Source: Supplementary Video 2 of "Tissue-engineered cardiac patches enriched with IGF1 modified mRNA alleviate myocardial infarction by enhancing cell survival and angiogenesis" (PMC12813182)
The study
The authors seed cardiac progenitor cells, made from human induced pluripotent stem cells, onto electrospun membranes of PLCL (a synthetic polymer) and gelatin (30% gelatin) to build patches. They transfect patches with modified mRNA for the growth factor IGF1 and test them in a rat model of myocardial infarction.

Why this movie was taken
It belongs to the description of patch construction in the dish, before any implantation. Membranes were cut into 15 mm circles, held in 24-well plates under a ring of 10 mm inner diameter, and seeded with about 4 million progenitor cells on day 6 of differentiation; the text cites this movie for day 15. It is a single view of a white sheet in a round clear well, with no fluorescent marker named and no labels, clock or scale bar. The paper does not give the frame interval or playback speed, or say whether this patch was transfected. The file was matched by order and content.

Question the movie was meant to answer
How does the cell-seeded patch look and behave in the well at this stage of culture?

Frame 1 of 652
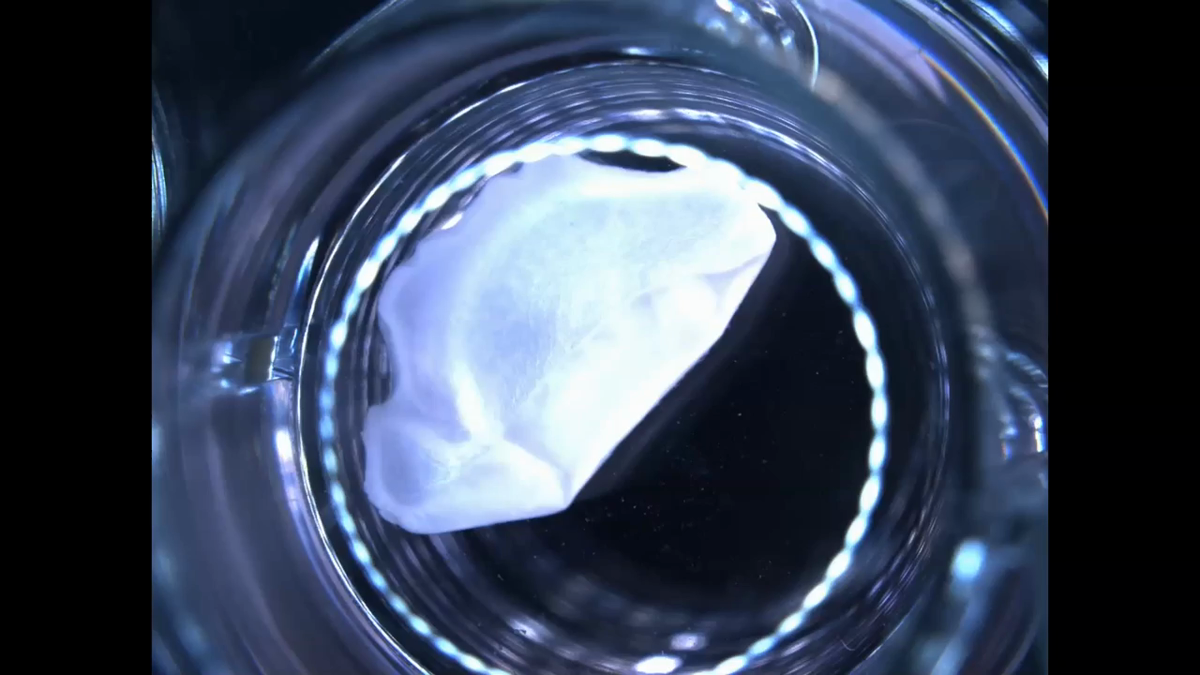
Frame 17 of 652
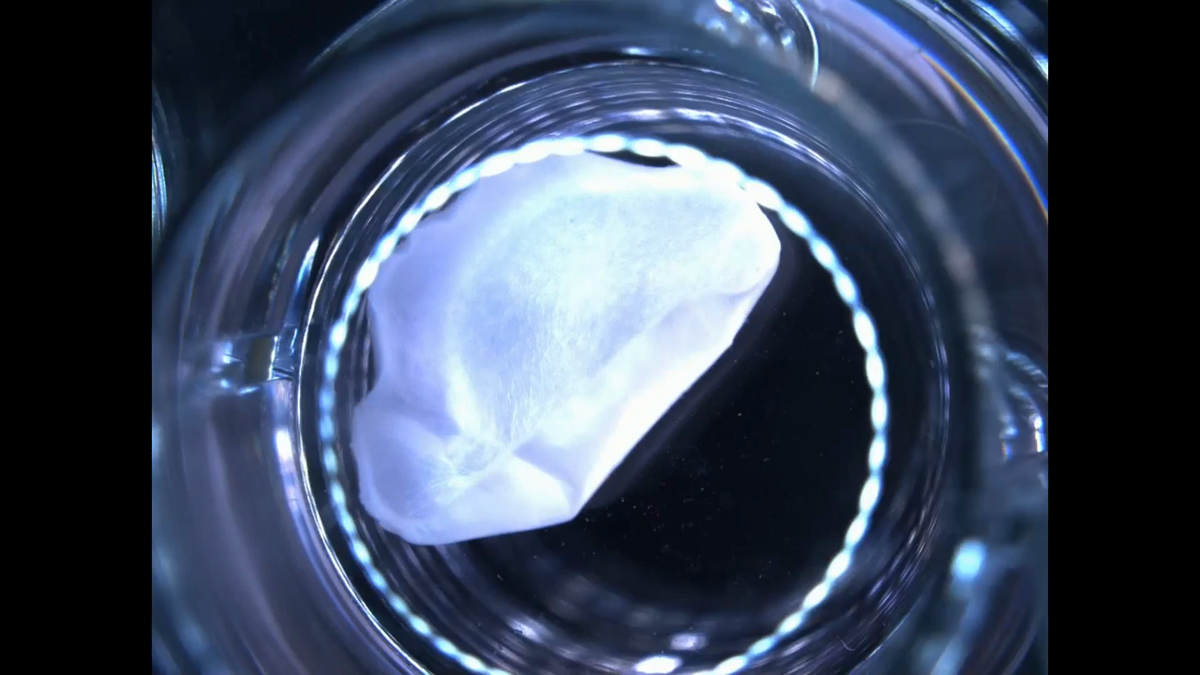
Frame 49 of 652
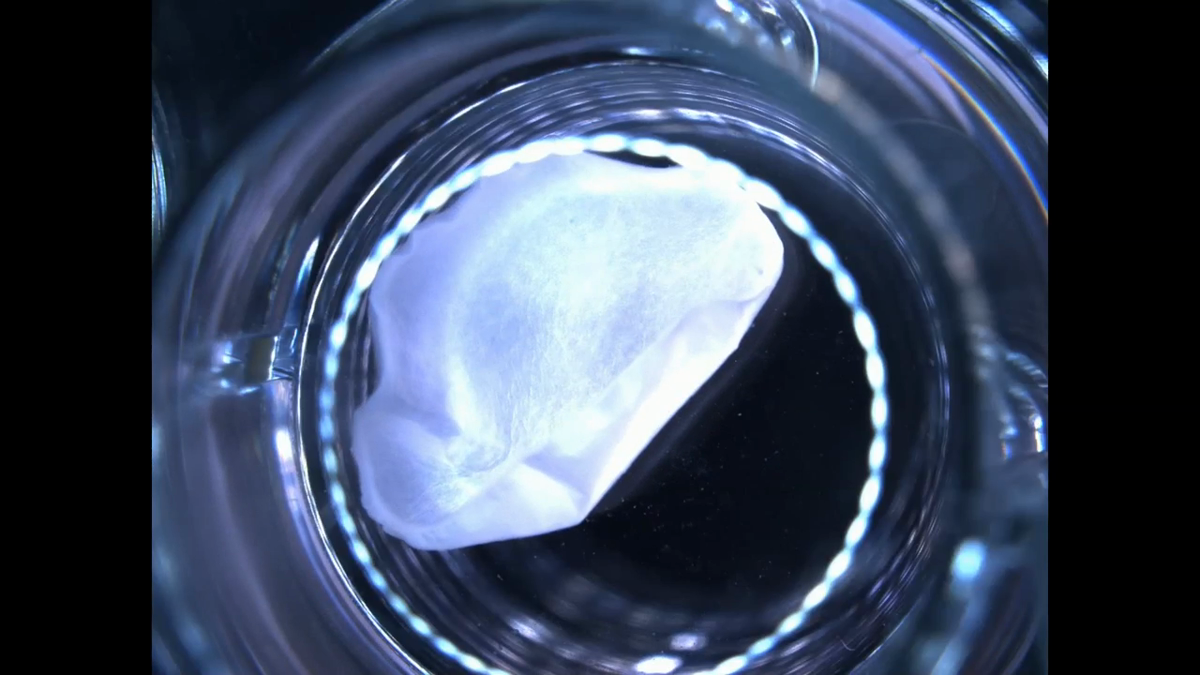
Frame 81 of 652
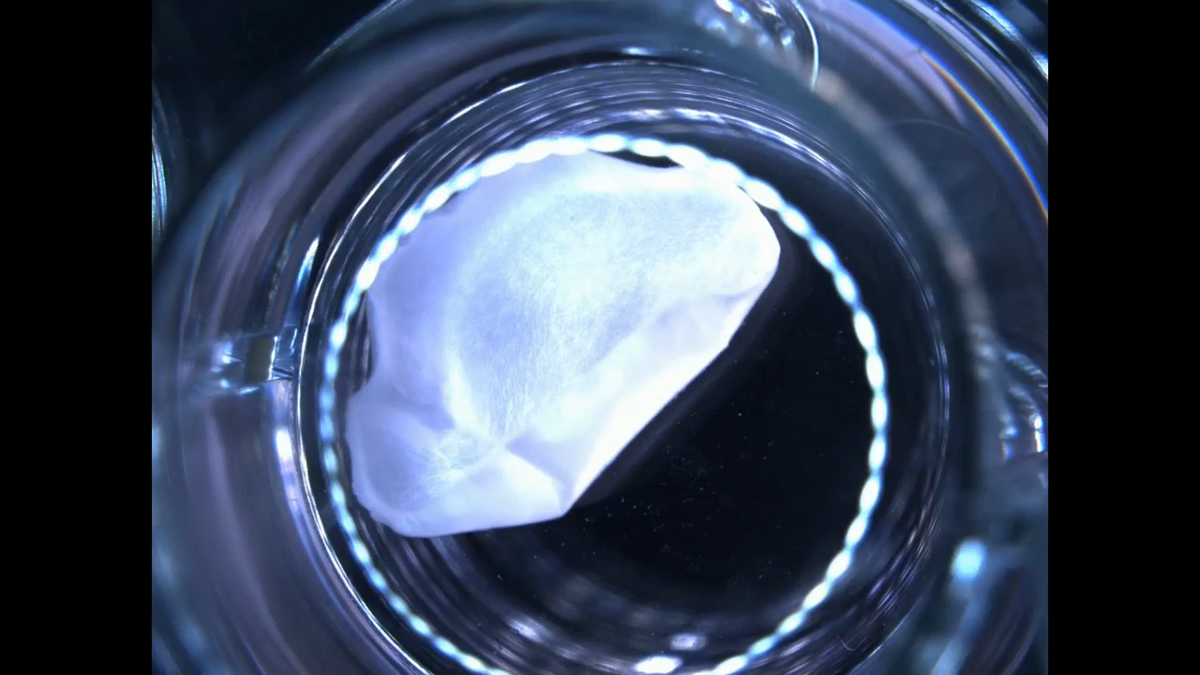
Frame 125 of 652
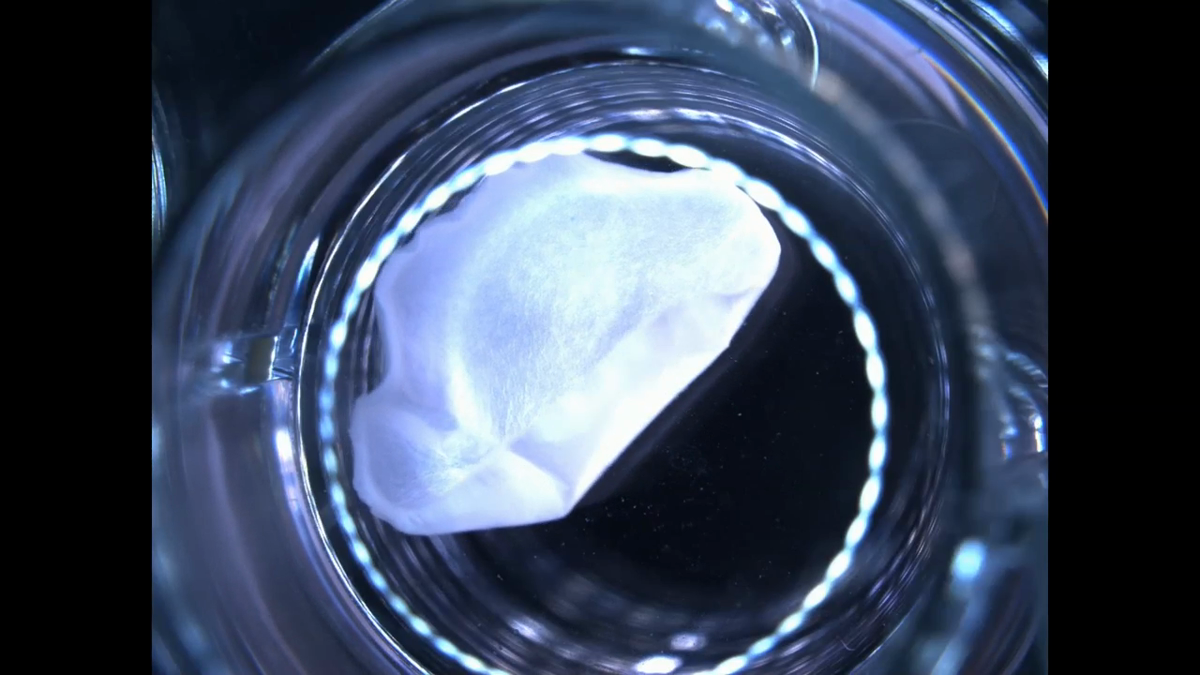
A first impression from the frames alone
Each beat ratchets the patch around the well by a near-constant step. Seen: the patch turns the same way after every beat, about 1.7 degrees each time and roughly 13 degrees between the first and last rests. The kymograph shows the resting edge moving to a new level after each closure and never returning. The turn comes mainly as the fold begins to reopen, is absent during rests, and is similar after short and long gaps, while nearby debris stays put. Inference: contraction and recoil are mechanically unequal, so a cyclic twitch becomes net movement, probably because the one-sided flap pushes on the floor or medium. The patch acts as an unintended cell-driven crawler, and the step size could report work per beat without a label. The background does not mention this.

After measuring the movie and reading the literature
Beating heart patch pivots one notch per beat
In one film of one folded sheet of beating human heart cells, the sheet turned about 1.8 degrees the same way with each of seven complete beats and almost stopped between them, pivoting about a point inside itself; what holds and pushes it was not tested.

The mechanism cannot be tested here: there is no cell-free membrane, blebbistatin film, side view or second patch. What follows is the motion of one patch in one movie.

The folded white patch closes and reopens once every 62-88 file frames. In 7 of 7 complete beats it ended turned clockwise, by 1.63-1.94 degrees (mean 1.79, SD 0.11), 12.6 degrees in all. I tracked the fibre texture of the flat part rather than the outline. Seven separate zones turned 11.8-13.6 degrees, and a synthetic turn was recovered accurately. The surroundings and debris moved less than half a pixel. The observation is real.

The timing is mostly as the first reader said. By half reopening, 92-103% of each step is done. The exceptions: one beat made 28% of its turn in closure, two showed about 1 px of base shift in closure, and one rest crept by about 0.2 degrees, although the longest was flat. Step size showed no evident dependence on the preceding gap, but seven steps say little.

Two points change the picture. The patch does not turn around the well: all seven pivots fall within a 13 px range inside the patch. And fold and base move in alternate phases in 7 of 7 beats. In contraction the fold edge swings about 2.4 degrees; in early relaxation the base swings about 1.6 degrees while the edge angle changes little; then the edge falls back about 1 degree.

The likeliest cause is stick-slip of the flat base on the dish, released as the fold begins to reopen. A synthetic crawler moves by such friction competition. A strict inchworm gait, with the fold as second anchor, is weakened by my own measurement: the fold corner moves outward 8-14 px while the base slips backward. That also suits a push against the fluid. Wall contact at the rim or unwinding of a tethered sheet remain possible. Tracking is poorest at full closure.

The paper cites the film only for spontaneous beating at day 15; the passages read, Figs 1, 3, 4 and 5 and the supplement text describe no turning. No other movie shows a patch in a dish. Muscle-driven walkers on dish floors are established, the nearest opened being a spontaneously twitching bilayer. What is left as new is the per-beat pivoting of an undesigned cardiac patch. The practical value is modest: a loose patch can shift its rest position with each beat, which matters for motion-based contraction analysis. Step size as work per beat is not supported.

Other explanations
(a) Camera, stage or plate motion: excluded, static parts within 0.5 px. (b) Outline or lighting illusion from the fold: excluded, seven zones of flat texture turn. (c) Looped or spliced film: unlikely, eight resting positions form a monotonic series; many frames are repeats, so time resolution is coarse. (d) Drift or swirl of medium: unlikely, little turn at rest and debris still, though debris may be stuck to the floor. (e) Fluid push from the reopening flap: about 30%; the outward-moving corner while the base moves backward fits it as well as it fits friction. (f) Contact with wall or ring at the upper rim as what pins or guides the patch: about 10%; the pivot is not the well centre. (g) Unwinding of a twisted, tethered sheet released by each beat: about 5%; seven similar steps without decay count mildly against it. Cell-free control that would exclude passive causes does not exist.

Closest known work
Nearest opened: PMC13658790 (keyword passages): centimetre-scale skeletal-muscle and hydrogel bilayer walking on a dish floor, best when twitching spontaneously, 6.2 mm/s, can turn a corner. Same: a twitching soft bilayer gains net travel on a dish floor. Differs: skeletal muscle, designed, no stable pivot or per-beat turn. LEFT AS NEW: only the per-beat kinematics in an undesigned human cardiac patch. PMC10032605 (passages): synthetic caterpillar crawler moving by friction competition between ends on arching and relaxing; no cells, straight line; its fixed end is not matched by our moving corner. PMC9417571 (passages): muscle biobot walkers, bending alters foot friction. PMC13704023 (review passages): swimming, rotating and walking actuators, including cardiomyocyte-driven steerable locomotion. PMC9299844 (passages): detached hiPSC-cardiomyocyte sheets; no net travel in the passages read. PMC3734142 (abstract only): vibration turned into rotation by friction. Older cardiomyocyte crawlers, known to me, were not returned by ten searches and not opened.

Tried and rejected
Turning around the well centre (7 of 7 pivots inside the patch). Camera drift, lighting, splicing. Step size growing with rest interval (r = 0.15, n = 7). Step as work per beat (no calibration). Falling bright area as tightening: measured in a fixed disc the patch leaves. Corner as a fixed anchor: it moves 8-14 px during the slip. Phase correlation on mmc2 failed (false shifts above 100 px) and was replaced by template matching.

